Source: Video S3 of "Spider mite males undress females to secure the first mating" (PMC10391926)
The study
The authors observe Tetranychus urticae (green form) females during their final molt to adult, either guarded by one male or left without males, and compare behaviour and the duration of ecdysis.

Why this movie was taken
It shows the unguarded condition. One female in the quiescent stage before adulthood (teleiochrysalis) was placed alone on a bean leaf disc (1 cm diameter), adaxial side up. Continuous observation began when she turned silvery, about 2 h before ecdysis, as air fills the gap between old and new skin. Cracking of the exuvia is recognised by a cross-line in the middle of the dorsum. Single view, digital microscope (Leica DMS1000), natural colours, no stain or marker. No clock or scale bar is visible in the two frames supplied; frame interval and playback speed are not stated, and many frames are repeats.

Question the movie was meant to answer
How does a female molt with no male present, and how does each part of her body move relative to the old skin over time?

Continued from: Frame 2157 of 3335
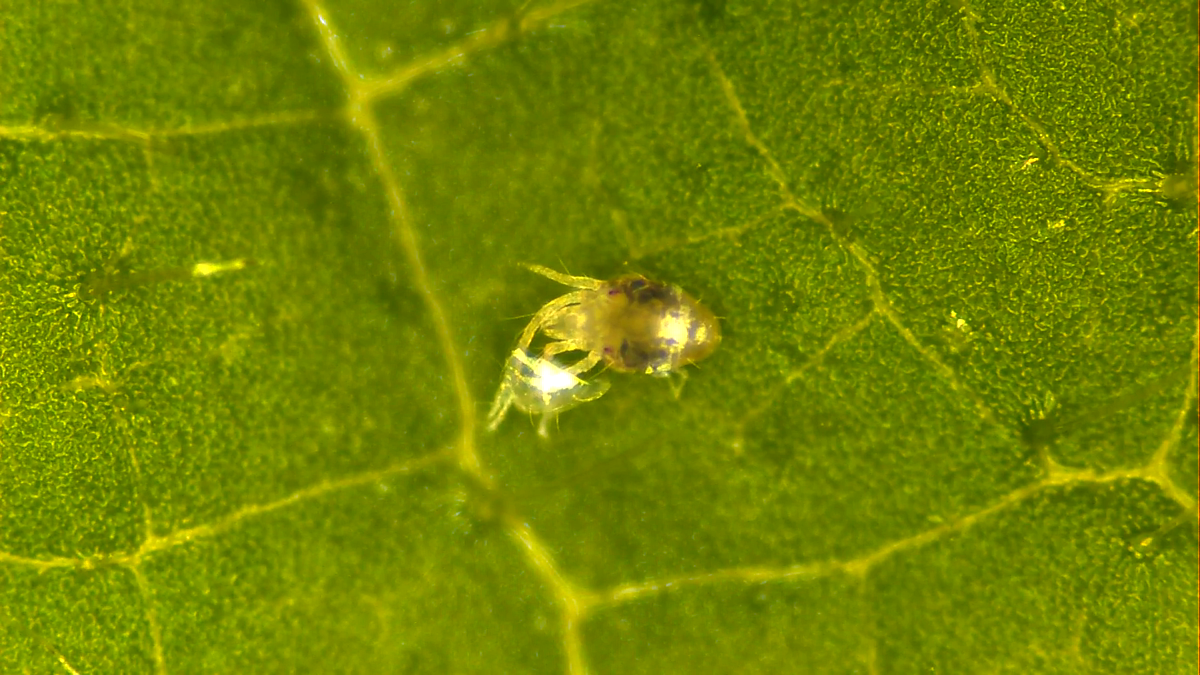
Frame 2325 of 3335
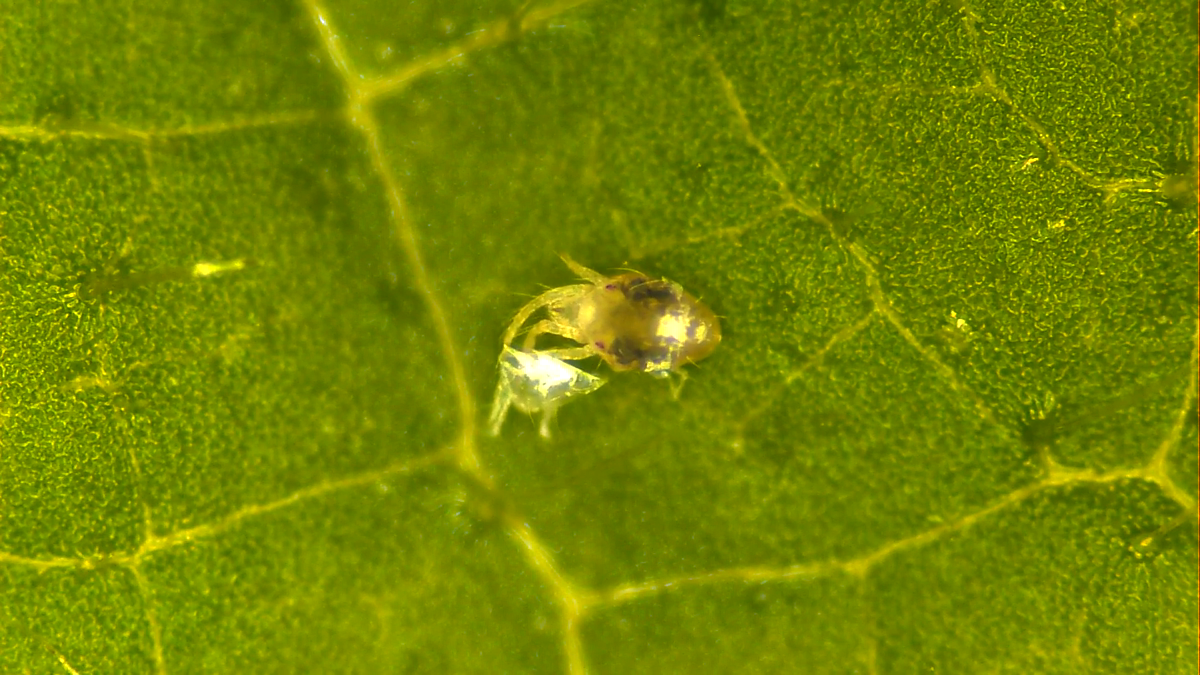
The female is drawing more of her trapped front limbs out of the shell, and they now stretch towards its forward rim. Before mid-interval the limb beside her left eye, which had dropped steeply into the shell's rear part, swings abruptly forward. It ends up long and nearly straight along the rim, while the arched right limb stays bent into the shell. She has probably pulled the left limb mostly or wholly out of its sheath; late on it lifts off the rim along much of its length, but its tip stays too close to the peak to show whether it is free. The shell then tilts and its rim rises again into a peak, so the earlier flattening was only a temporary easing of strain.

Her freed right leg first points further forward, then swings outward and holds there, probably searching for purchase or counterbalancing the pull. Her eyes shift slightly, but her hind tip and rear leg sheath stay put, so the rear anchor holds. The cross-line between her gut patches reappears for several tens of frames and fades again, which confirms that its absence did not mean the rear skin had slipped back. A fine edge becomes clearer along her right gut patch, perhaps the rear skin lifting; most of the hind sheen remains.

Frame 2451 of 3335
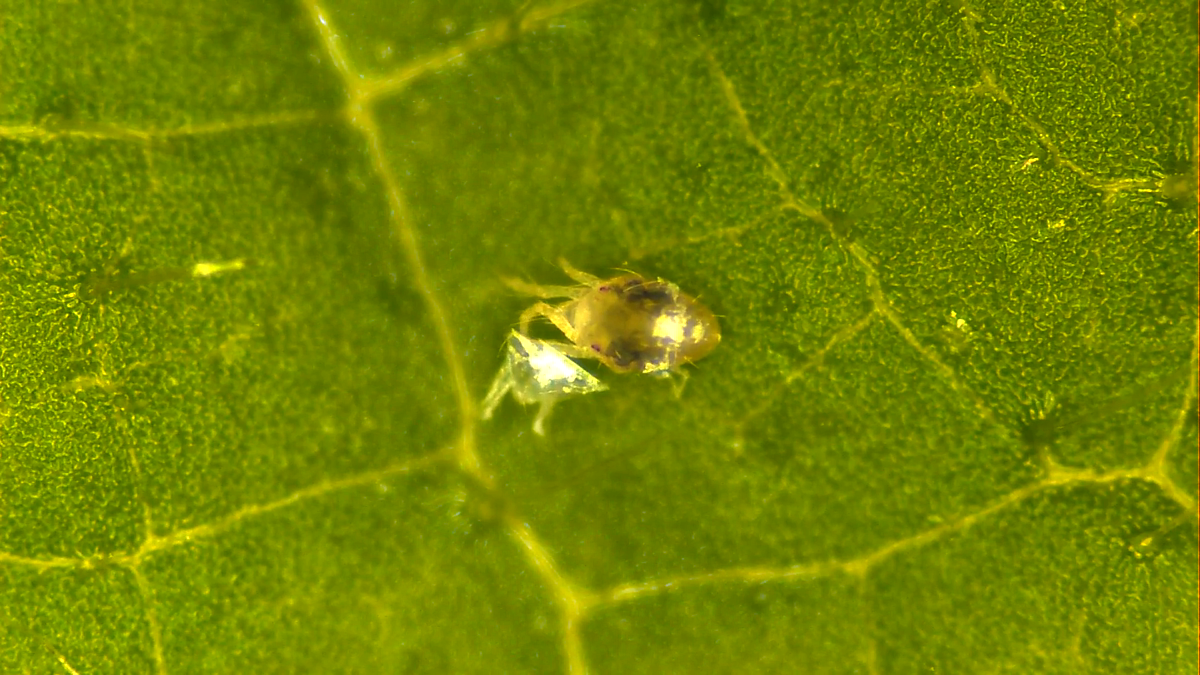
The female pulls a second and then probably a third leg free. The long arched limb on her right, probably right leg I, slips out of the shell early in the interval and springs nearly straight forward. Its release supports the earlier reading that the first freed limb was right leg II. Soon afterwards the limb beside her left eye, probably left leg II, rises out from under the rim and lies across it, with a blurred tip that shows several times beyond the shell's peak. That tip can no longer be inside the shell, although the limb repeatedly drops back against or behind the rim.

Right leg I swings outward, back inward and outward again, its tip often blurred, and finally looks shorter. She is probably lifting and flexing it in search of purchase. Right leg II meanwhile changes little.

At the end the inner limb, probably left leg I, bows sharply and the shell's peaked rim is drawn toward her, so she is probably flexing that limb against a sheath that still grips its tip; it now looks like the last one held. Her hind tip, rear leg sheath and most of the hind sheen stay in place, with no clear further slippage of the rear skin.

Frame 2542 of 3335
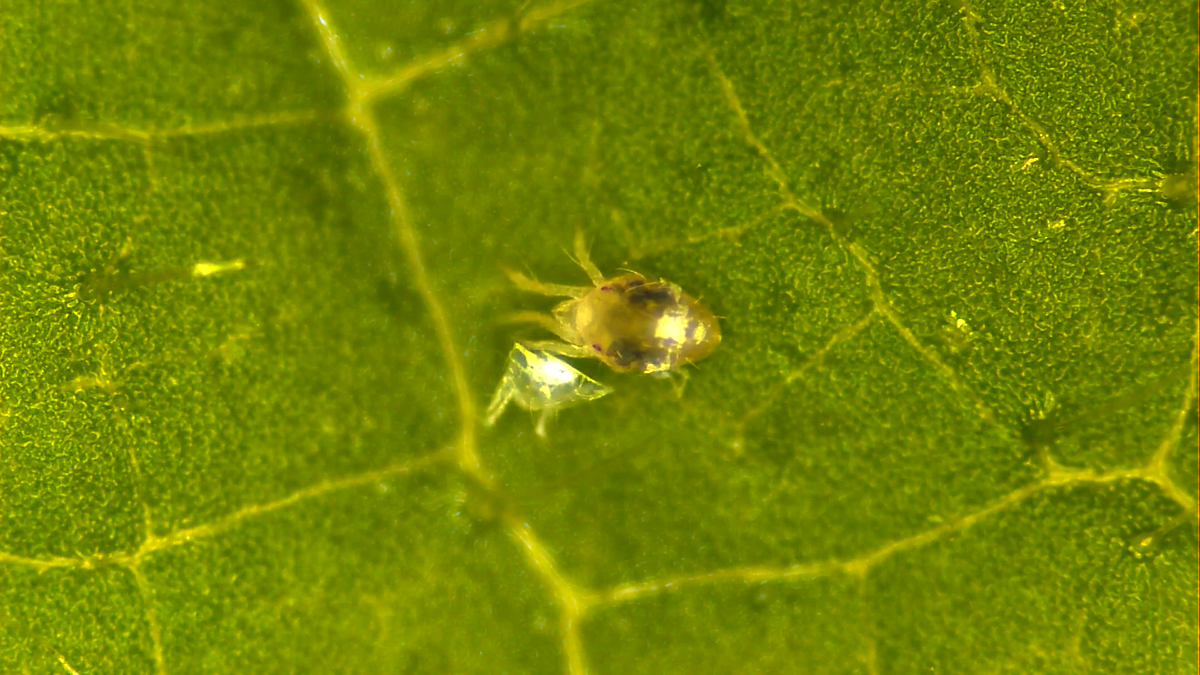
The female frees what is probably her last trapped front leg: the bowed inner limb, probably left leg I, slips abruptly out of the shell's peaked rim just after mid-interval. Before that it stays bent and caught while right leg I swings inward beside it, reaching toward the rim, then swings forward again. She may be using that free leg to push at the old skin, though contact is not certain and it could be an unaided stretch. After release, left leg I looks short and blurred, then curves forward and straightens beside right leg I, probably as she flexes and then extends it above the leaf.

The limb beside her left eye, probably left leg II, is already out: just before left leg I lets go, it lies across the rim with its tip well past the peak. Both left legs blur together at the moment of release, and left leg II then drops back beside the rim, so it touches or overlaps the shell without being visibly held by it. On each side, then, leg II has come out before leg I, and the right pair before the left. The shell's peak settles slightly away from her, as expected once a pulling limb lets go. Right leg II extends outward and holds there, perhaps as a brace. Her hind tip, rear leg sheath and hind sheen show no clear change, so the rear skin still waits.

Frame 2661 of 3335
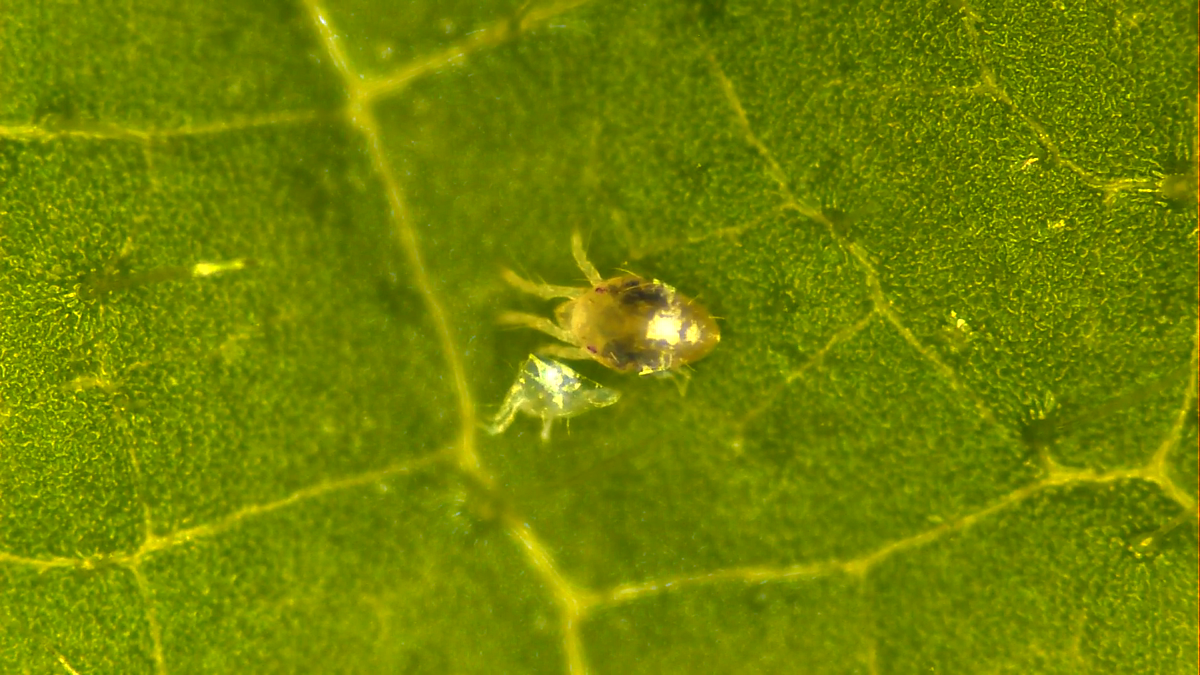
The female, her front legs out of their sheaths, lets the empty front shell fall away beside her. The shell shifts little at first; around mid-interval its surface facets change, and at the end its peaked rim drops back from her, its rear edge rotates and the whole skin settles slightly rearward along her left side. The limb beside her left eye, probably left leg II, looks shorter than before and ends just beside the peak. As its tip was already seen clear of the shell, she has probably flexed it or lowered it behind the rim, though light contact with the old skin remains possible.

Left leg I straightens, curves again and then extends beside right leg I. It and right leg II come into sharper focus, perhaps because she is lowering them toward the leaf for purchase. Her eyes and left gut patch edge forward by a small amount while her hind tip barely moves, perhaps the first pull against the rear skin.

The silvery flecks along her right rear margin become more conspicuous, which could mean that skin is lifting or catching light differently. The central hind sheen and rear leg sheath remain, so the rear exuvia is still on.

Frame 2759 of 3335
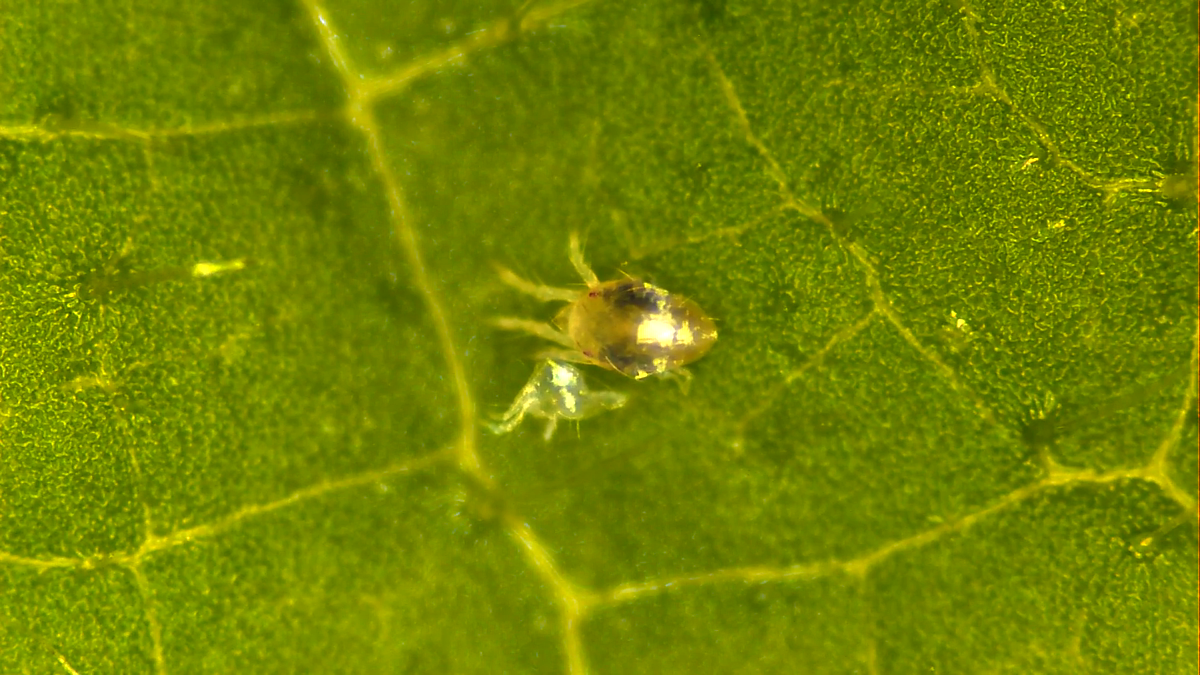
The female now has all four front legs clear of the front shell and rests on her new front half. For the first part of the interval little moves. The shell then rolls abruptly: its tall peak drops and its facets rearrange, while left leg II appears as a straight limb reaching forward past the rim. It soon looks shorter again, so she probably flexed it back or lowered it behind the shell. The reach shows the leg at full length outside the old skin, and it may itself have nudged the shell over.

All four front legs extend from her body, and the pointed mouthpart region shows between the first pair. The other three change only slightly, as though she is pausing or bracing, and her body shifts slightly forward.

The silvery flecks spread along both rear margins and the central sheen spreads forward and breaks up toward her hind tip. The rear skin may be loosening over trapped air, or a small body tilt may alter the glare; that skin and its leg sheath are still on.

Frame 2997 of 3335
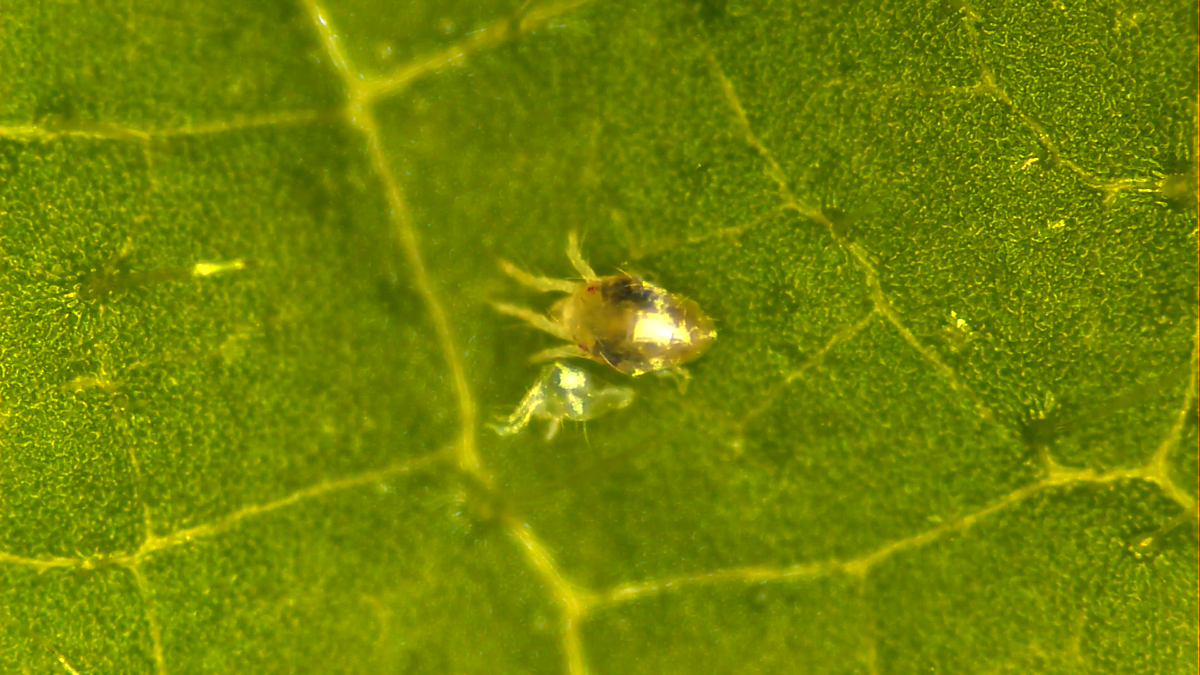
The female, with her front half free, is turning it away from the discarded shell, while her hindbody stays inside its own skin. Left leg II gradually comes into view as a distinct limb, with open leaf between it and the rim, so she is now entirely clear of the front shell. Left leg I then swings toward her right, her left eye and pointed mouthparts become clearer, and her front shifts slightly the same way while her hind tip holds its place. She is therefore pivoting on the anchored rear, probably by pushing or pulling with her free front legs, although their blurred tips do not prove a firm grip on the leaf.

The shell moves only slightly, mostly backward along her left side, as an empty skin nudged aside would. Her rear leg sheath stays put and the hind sheen persists, its changing patches probably reflecting the body's tilt. Legs III and IV are not visibly free, so any pull on the rear skin has not yet dislodged it.

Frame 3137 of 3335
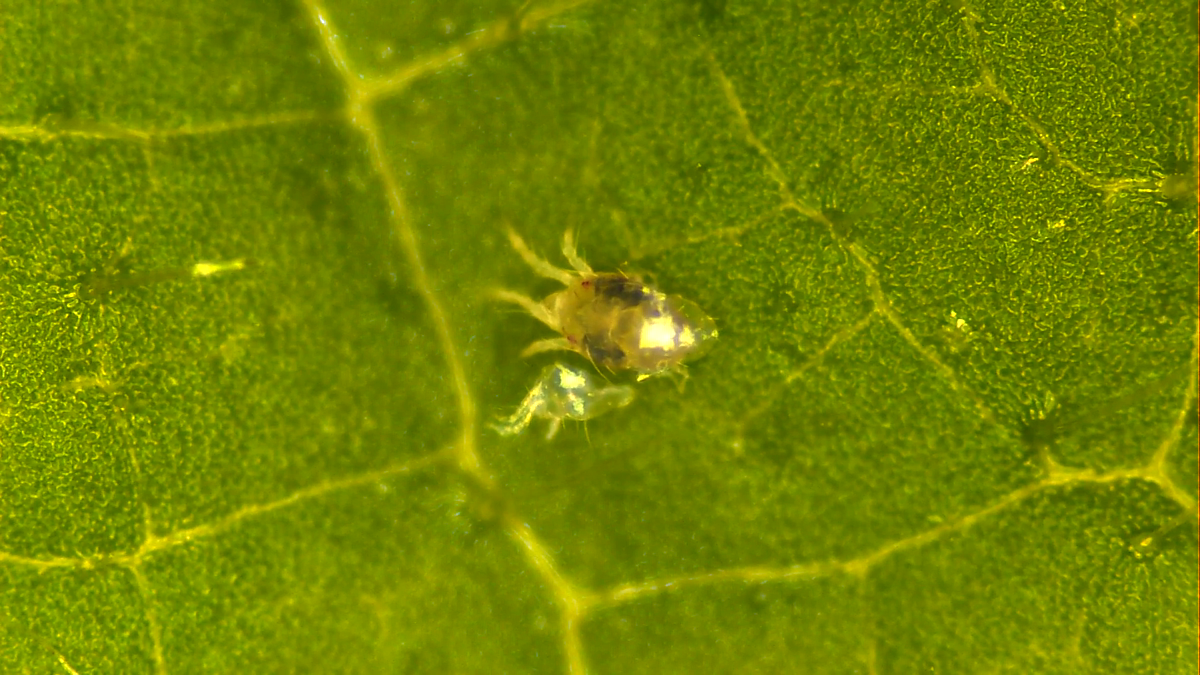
The female has begun to draw her hindbody forward out of the rear skin, using the front half she has already freed. Her eyes, mouthparts and dark gut patches creep forward and slightly to her right, while the hind tip, central silver patch and rear leg sheath stay almost where they were. Because the gut patches move relative to that sheen, the body is probably sliding inside a skin that stays put. The hind end turns paler and more translucent, as an emptying sheath would, and a curved edge sharpens across her mid-back, probably the front rim of the rear exuvia. My earlier suggestion that this skin slips backward now looks less likely than her advancing out of it.

The advance is gradual, with a quicker outward swing of right leg I past mid-interval. She is probably pulling on the leaf with her front legs, helped by body contraction, though grip is not visible. Legs III and IV are not visibly free, and the discarded front shell lies still, so she no longer pulls on it.

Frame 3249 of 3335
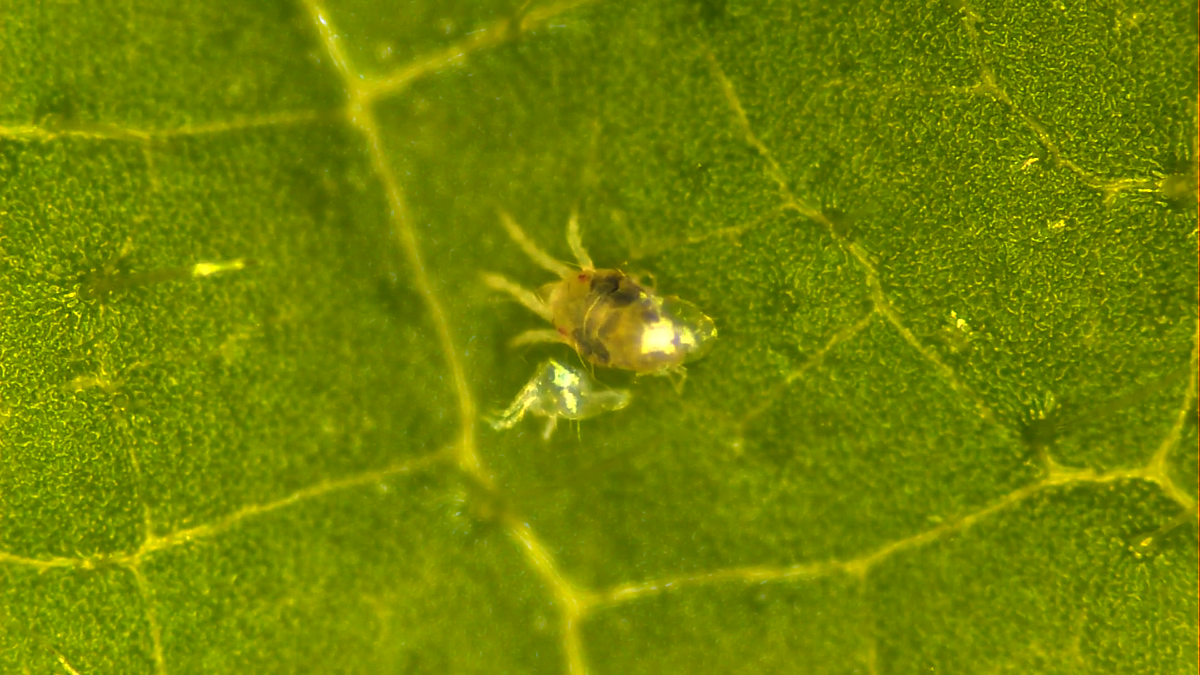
The female keeps drawing her hindbody forward out of the rear skin, slowly and without any abrupt release. Her eyes and gut patches creep forward and toward her right, while the hind tip, central silver patch and left rear leg sheath hold their places. The emptied skin now stands out as a clear, translucent cap behind her right flank, and the silvery flecks along both rear margins fade, probably because her body has pulled away from the skin there. This supports the view that she advances out of an anchored exuvia.

Fine arcs become distinct across her mid-back between the gut patches. They are probably folds in the new cuticle as the body contracts and stretches, so the single edge I took for the exuvial rim may have been one of these.

A short bent limb is clearer beside her right flank, possibly leg III being flexed out, though a sheath would look similar. Her front legs shift forward with the body, consistent with pulling, but grip remains unproven. The discarded front shell is only nudged slightly forward.

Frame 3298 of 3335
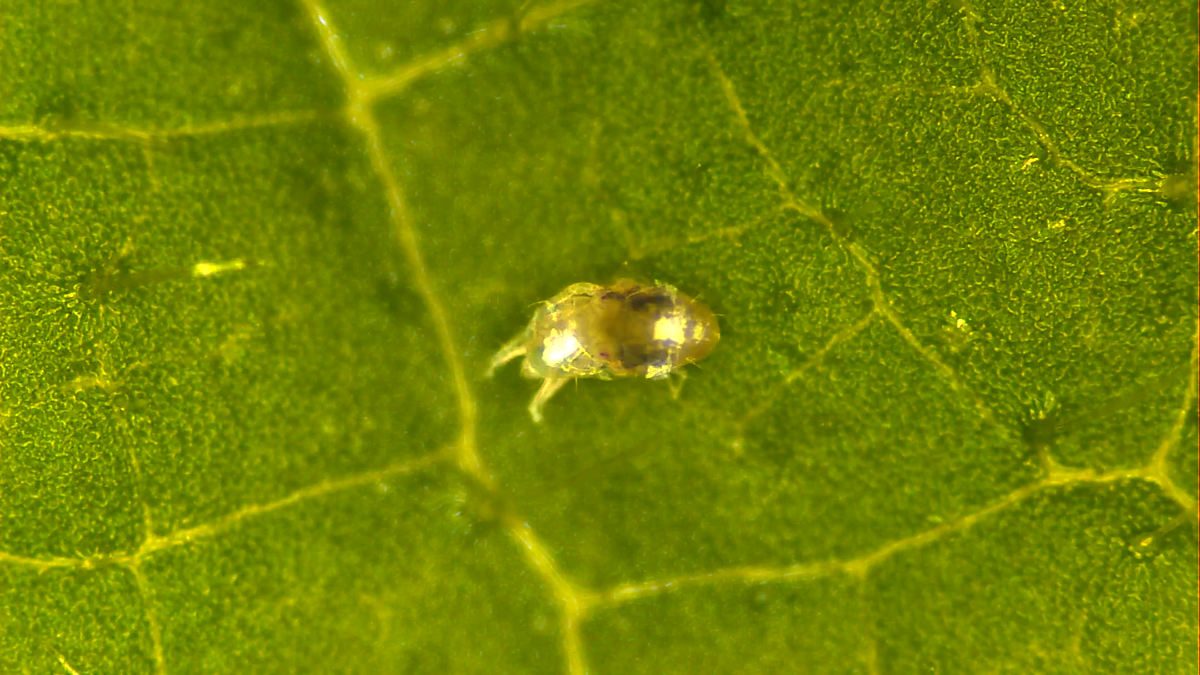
The female goes on drawing her hindbody forward out of the rear skin until the movie cuts back to an earlier stage of the same molt. Up to the cut her eyes and left gut patch keep edging forward and toward her right, at least as fast as before, while the hind tip of the old skin stays fixed. The arcs across her mid-back soften, as new cuticle would when folds stretch out, and the left rear leg sheath shifts slightly for the first time, perhaps because the leg inside it is being pulled. A bent limb stays visible beside her right flank, possibly leg III.

In the current frame most of her front legs are again inside the silvery shell, with the foreleg sheaths attached and no leg free. Shed cuticle is dead and cannot be put back on, so this is an edit or replay, not a reversal; it resembles the moments shortly after the movie began.

The two stages side by side support the earlier reading. The hind tip, now filled with amber body, was a clear, empty cap just before the cut, and her eyes and gut patches then lay further forward. She had therefore partly vacated that skin, probably by pulling with her front legs and contracting her body. The last stage reached does not show full release, so unaided completion remains unseen here.

